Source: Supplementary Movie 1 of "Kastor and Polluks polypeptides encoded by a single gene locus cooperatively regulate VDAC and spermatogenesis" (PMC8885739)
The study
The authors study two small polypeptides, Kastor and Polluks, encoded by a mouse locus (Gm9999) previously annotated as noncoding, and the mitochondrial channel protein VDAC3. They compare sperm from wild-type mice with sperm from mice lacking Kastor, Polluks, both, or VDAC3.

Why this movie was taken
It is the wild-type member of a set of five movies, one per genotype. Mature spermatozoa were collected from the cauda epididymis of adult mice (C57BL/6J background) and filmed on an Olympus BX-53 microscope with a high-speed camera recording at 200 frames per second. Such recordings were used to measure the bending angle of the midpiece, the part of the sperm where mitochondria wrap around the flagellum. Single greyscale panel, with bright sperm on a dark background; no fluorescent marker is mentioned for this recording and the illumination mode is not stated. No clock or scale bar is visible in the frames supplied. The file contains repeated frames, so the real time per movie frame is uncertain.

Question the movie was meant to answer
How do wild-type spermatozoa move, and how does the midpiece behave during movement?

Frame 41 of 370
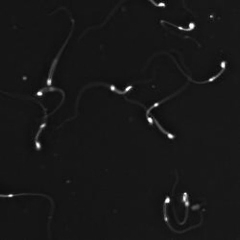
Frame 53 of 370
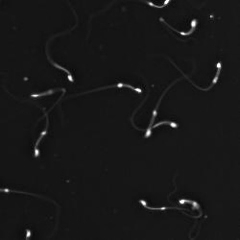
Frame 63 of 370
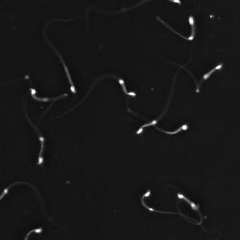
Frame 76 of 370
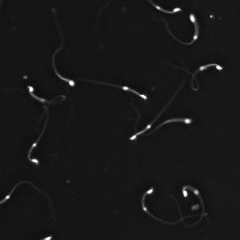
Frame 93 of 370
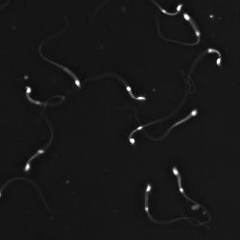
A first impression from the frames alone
An apparent half-roll seems to reverse the cell's turning direction as well as the side of its hook. Seen: the far-right cell turns from pointing right to pointing up, shows a straight midpiece and thin head near 53-74, then turns the other way until it points down by about 148-222. The central cell turns from right to down over frames 1-211, shows a narrow head and straight midpiece near 207-222, then turns back through right to pointing up by 370. The cell just above it looks edge-on near 251-254 and again near 317; its long turn in one sense appears to reverse weakly between these events and to resume afterwards. Known: mouse sperm beat asymmetrically, and rolling can average a curved path into a straight one. Inference: rolls that are rare or incomplete act as steering switches that mirror the path curvature. The notes recorded only the change of hook side. Three cells is a small sample, and head swing confuses instantaneous heading.

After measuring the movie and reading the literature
Rolling sperm can flip their turning direction
In two freely moving normal mouse sperm, all three lasting changes of turning direction came with a change in the side to which the cell bows, as expected if the cell rolled over, an effect already published for mouse sperm in 2014.

Tests that failed or could not be run come first. The hook side and the downward cheek cannot be read at 240 pixels, so a completed roll is inferred. Head width, the reader's marker, is no better than chance near the central cell's reversal. The far-right cell has 3 of 4 scored reversals without a change of bow side, and the mutant movies do not repeat the link above chance.

What is seen is narrower. In two freely moving wild-type cells, 3 of 3 reversals of turning came with a change in the side to which the midpiece bows. The central cell turns clockwise in every bin up to frame 200 and counter-clockwise in every bin afterwards, while its bow changes from right to left; its head rounds and its midpiece is straight at 207-216. The droplet-free cell turns counter-clockwise for over 200 frames, then clockwise, then counter-clockwise again. It is sharply edge-on at about 250 and 316, close to both bow changes. The smoothed heading turns about 15 frames earlier, less than one beat, so which comes first is open. The first of these events also coincides with crossing another flagellum.

The far-right cell does show an edge-on frame at 59 and a bow flip, but it is nearly stalled with a looped tail, its earlier turn lasts about one beat, and its bow-turn relation then is opposite to the central cell's. Its turn may be tethering.

In other movies, double-knockout cells circle steadily, some each way, with no reversal in 6 cells, which fits absence of rolling. In the Kastor knockout 6 of 12 reversals had a bow flip, about what chance gives; Polluks 0 of 2 and VDAC3 0 of 3. The sign linking bow to turn also differs between movies, so waveform matters.

A roll that mirrors an asymmetric beat is the best explanation for the two free cells. Its cause and the roll itself are untested here; the support comes from Babcock and colleagues (PMC4354980), who saw the cheek directly, found it sets the sense of circling in more than 50 mouse sperm, and showed a cell that rolls, reverses, rolls back and resumes. Later papers repeat the rule. The source paper uses these films only for bending angle. So the observation is partly confirmed, in two of three cells, and is already known.

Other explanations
(1) Mechanical deflection or tethering. For: far-right cell nearly stalled with a looped tail; the droplet-free cell crosses the central cell's flagellum at about 235-262, at its first reversal. Against: the bow stays flipped for about 60 frames and flips back near 315; the central reversal lasts about 150 frames. About 12% for the two free cells, 45% for the far-right one.
(2) A switch of beat asymmetry without a roll. For: would flip bow and turn together; the bow-turn sign relation differs between movies, same sign in 23 of 27 windows in dKO, 14 of 20 in WT, 0 of 7 in Kastor KO (windows not independent). Against: sharp edge-on frames in the droplet-free cell. About 10%.
(3) Head swing or smoothing. Against for the two free cells: reversals last several beats and repeats were removed. For, in the far-right cell: slow beat. About 3% and 15%.

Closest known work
PMC4354980 (Babcock and others, BMC Biol 2014; passages opened) is the nearest. Same: mouse sperm, high-speed film; right-cheek cells circle CCW and left-cheek cells CW without exception in more than 50 cells; Fig. 4F is a cell that circles CW, rolls, circles CCW, rolls back and resumes CW. That is the droplet-free cell's three-part path with the senses exchanged. Different: cheek seen directly there, only bow side and head width here. Left as new: nothing established; only the lead under novel case.
PMC6023239 (passages opened): mouse rolls alternate in sense; non-rolling cells circle.
PMC9502204 (passages opened): restates the cheek rule.
PMC8387022 (bovine, not opened, opening) and PMC11809349 (modelling, not opened): rotation lets an asymmetric beat progress.

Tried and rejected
Head width as a roll marker: at chance in the central cell. Aligned head crops for hook side: too coarse, so the reader's hook-side test could not be run; bow side was used instead. Far-right head and droplet labels swapped in a check, corrected in a check. Automatic pairing in a check includes some stuck or mispaired cells; a check used a chosen list of pairs. My first version called the Kastor and Polluks movies partial repeats; a check does not support that and it is withdrawn. It also said dKO bow signs never change; 2 of 6 cells have one flip.

